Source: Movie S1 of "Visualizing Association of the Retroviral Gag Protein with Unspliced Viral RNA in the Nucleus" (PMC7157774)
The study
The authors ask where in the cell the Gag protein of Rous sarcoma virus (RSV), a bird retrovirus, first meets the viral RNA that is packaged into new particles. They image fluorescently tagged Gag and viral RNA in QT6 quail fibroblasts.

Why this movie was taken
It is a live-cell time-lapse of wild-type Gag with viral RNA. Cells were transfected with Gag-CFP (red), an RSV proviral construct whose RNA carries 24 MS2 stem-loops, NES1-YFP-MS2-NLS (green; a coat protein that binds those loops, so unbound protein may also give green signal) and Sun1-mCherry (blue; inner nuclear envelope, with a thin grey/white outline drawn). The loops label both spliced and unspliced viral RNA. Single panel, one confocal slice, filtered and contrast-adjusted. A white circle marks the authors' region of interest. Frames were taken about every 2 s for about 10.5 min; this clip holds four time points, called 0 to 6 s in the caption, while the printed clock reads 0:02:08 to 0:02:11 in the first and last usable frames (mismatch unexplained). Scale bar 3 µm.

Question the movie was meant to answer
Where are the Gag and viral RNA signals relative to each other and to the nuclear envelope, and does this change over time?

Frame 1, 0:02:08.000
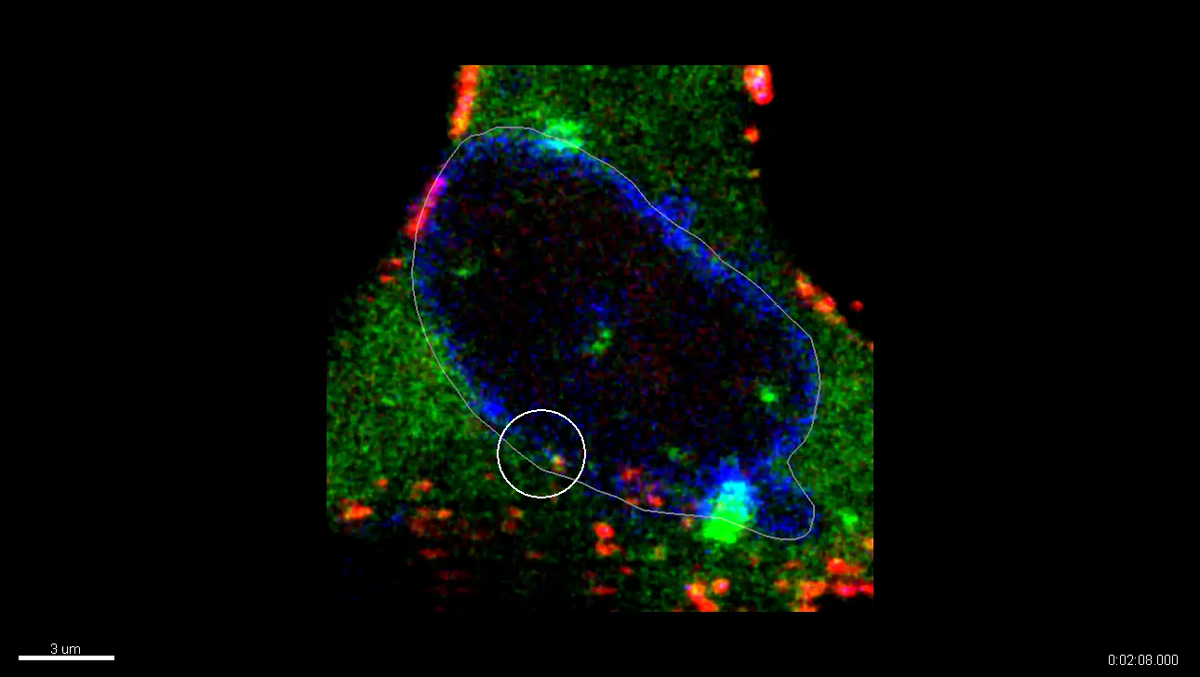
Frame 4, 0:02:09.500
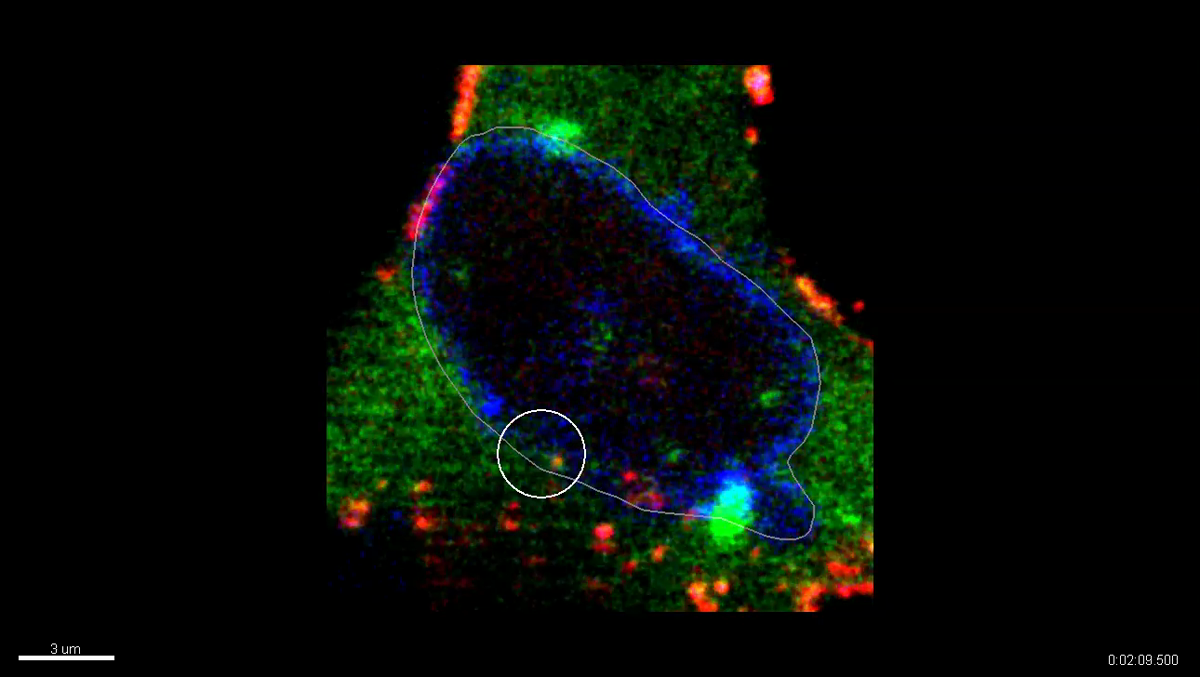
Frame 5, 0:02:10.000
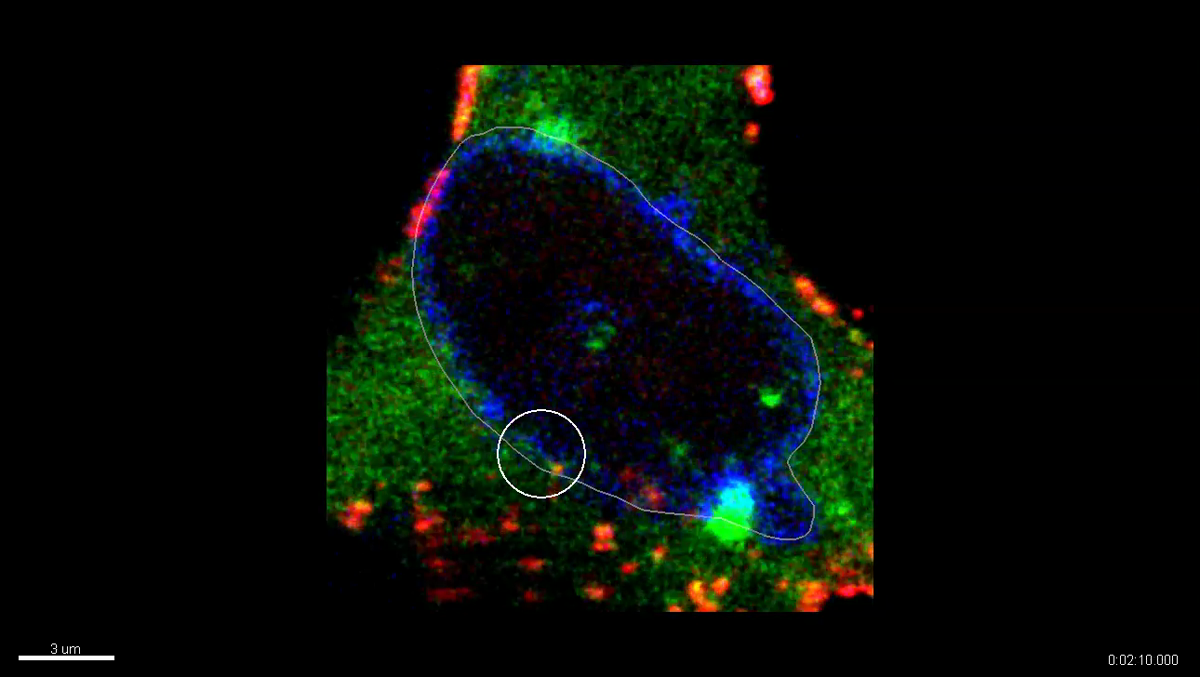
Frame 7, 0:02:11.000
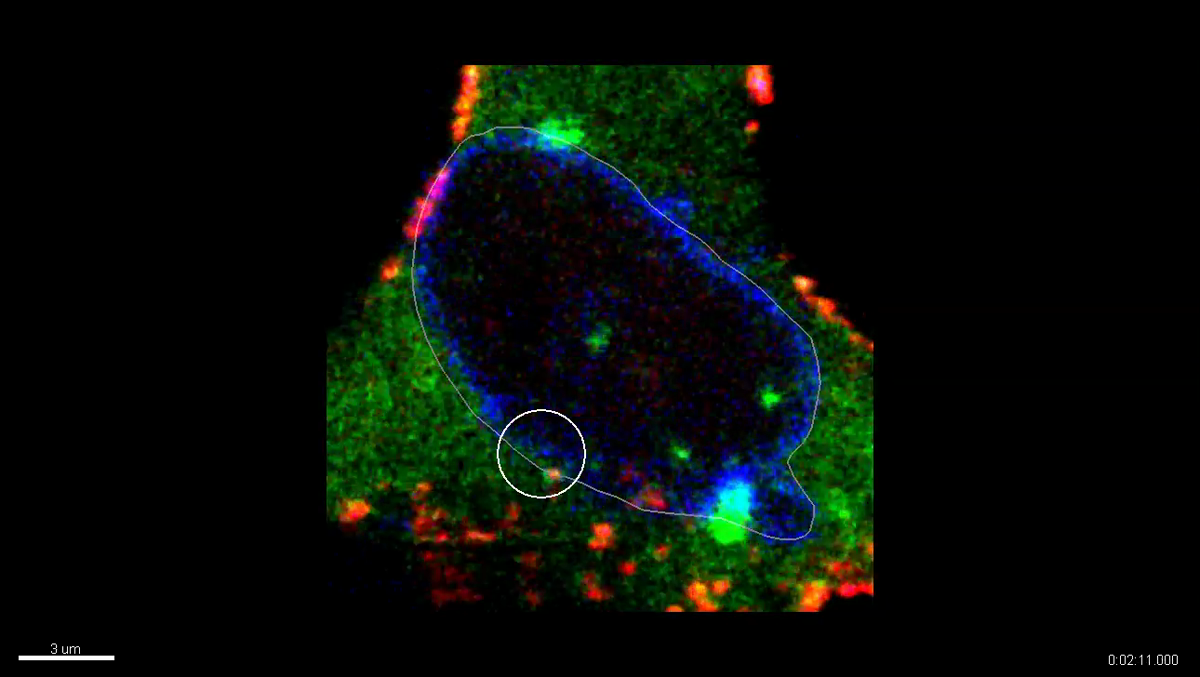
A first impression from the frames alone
One Gag–RNA focus keeps both signals while moving outward from the Sun1 band to the drawn envelope line. The focus carries Gag and coat-protein signal at all four time points. It stays about 0.4 µm inside the line for two of them, touches the line at the third and straddles it at the fourth. Whole-cell drift is negligible and the Sun1 band does not follow. Other Gag foci on the same border carry little coat-protein signal, so the overlap is unlikely to be channel leakage. A wait at the inner edge followed by two outward steps is what a complex engaging and then crossing a pore would look like, and would support Gag joining viral RNA before export. The steps are near the resolution limit, so a short random walk remains possible.

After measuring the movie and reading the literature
Virus protein–RNA spot drifts outward at nuclear edge
In one cell, one spot carrying a bird-retrovirus protein and its RNA label shifts about 0.4 micrometres outward at the edge of the nucleus within seconds, as the authors already report, but the line it crosses is drawn outside the actual envelope signal, so these four images do not by themselves show the spot passing through the envelope.

What could not be tested comes first. Four images of one focus in one cell, with no pore marker and no export block, cannot show nuclear origin, pore passage, a docking wait or a mechanism. The direction test that could be run does not reject chance: with three steps, random signs give this net outward move one time in eight, the smallest value possible, and a Gaussian walk gives it 7% of the time, or 15% two-sided.

What is seen is real. The Gag centre lies 0.40, 0.39, 0.18 and -0.02 um inside the drawn line, and the coat-protein centre follows it. The image drifts by 0.02 um or less. The RNA-label signal exceeds its surroundings by about five standard deviations in four of four images. In each image 15-19 of 40-47 Gag foci carry almost no extra green, so uniform leakage is not the cause. The motion is in the tail of other tracks but not unique.

The interpretation needs narrowing, because the grey line is not the envelope. Near the focus the Sun1 ridge lies 0.55 um inside the line (bootstrap 0.45-0.65), and cytoplasmic coat protein reaches 0.75 um inside (0.45-0.85), pooled over four images. The clean left wall gives 0.48 and 0.42 um. The focus therefore begins on or slightly outside the Sun1 ridge. That offset is below optical resolution, single-image estimates are loose, and channel registration is unknown; a nuclear start is neither shown nor excluded. Straddling the line cannot be read as crossing a pore.

Fifty seconds later, in Movie S2, a focus lies just inside its outline and then about 0.3 um outside. If it is the same particle, it ended in the cytoplasm, but it did not travel outward steadily. Its green signal is also weak at 58 and 64 s. In the second cell, Movie S6, my tracker failed; by eye the focus reaches the line only in the last image. I count no independent repeat.

The source paper already describes this focus, inside at 2 s, moving through Sun1 from 4 to 60 s and cytoplasmic at 62-64 s, and prints the frames in Fig 2B. Fig 3C gives a second cell; Fig 1 shows constructs. The nearest later paper, PMC12421996, tracks a Gag-RNA complex leaving the nucleus with to-and-fro motion along its edge.

What remains is a caution about one illustrative clip: its outline makes the focus look deeper in the nucleus than Sun1 does. It does not overturn the paper. Low interest.

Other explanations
(a) Authors' reading, a nuclear complex exported through the envelope in this recording: about 25%. For: inside the drawn line at first, outside at 62-64 s; the same group later shows a comparable event in a stable line. Against: start is not clearly nuclear by Sun1 or the coat-protein edge. (b) Undirected wandering of a perinuclear focus, or z motion past a sloping envelope (single slice, 2 Airy-unit pinhole): about 20%. For: sign-flipping gives 1 in 8, the smallest value three steps can give, and 0.11 over both clips; a Gaussian walk gives 7% one-sided, 15% two-sided; distance to the outline is -0.02 um at 6 s but +0.09 um at 58 s. Against: focus ends outside. Overlaps the best explanation and cannot be separated from it here. (c) Drift: excluded. (d) Uniform leakage: excluded as sole cause. (e) Chance overlap with diffuse coat protein: unlikely in S1 (z about 5 in 4 of 4), but at 64 s in S2 green at the Gag peak does not stand out (z = -0.3) and at 58 s is weak (z = 2.2). (f) Docking wait at a pore: not testable at 2 s sampling; published single-mRNA transit is about 12-180 ms, up to several seconds in one system.

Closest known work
PMC7157774 (source, opened): same focus, frames and reading; only distances and the outline offset are added here. PMC12421996 (nearest later paper, opened): same group, 2025, stable QT6 line, one instance of a Gag-unspliced RNA complex leaving the nucleus, to-and-fro movement along the nuclear edge, distance plots, and dominant-negative Nup98/Nup214 that trap Gag in the nucleus. PMC4159864 (opened): review of single-mRNA pore export with docking, transport, release and frequent abortive events; cellular mRNA, far faster sampling. PMC7696413 (search listing only): HIV-1 Gag and unspliced RNA at transcription sites. Left as new: only the outline caveat.

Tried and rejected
Whole-frame drift and uniform leakage rejected; near-duplicate frames found, four real images. Failed measurements: first inside/outside mask did not fill the nucleus (interior bins empty, signs for inside points unusable); one S2 sign in a check (+0.27 um at 64 s) was wrong because the circle gap misled the side test, and checks show it outside; S2 rim profile near the focus too noisy, and S1 coat-protein edge undefined in one far segment (-0.12 to 1.98 um); S6 tracker locked onto the drawn line (0.02-0.06 um every time) and used an assumed scale, so it is discarded.

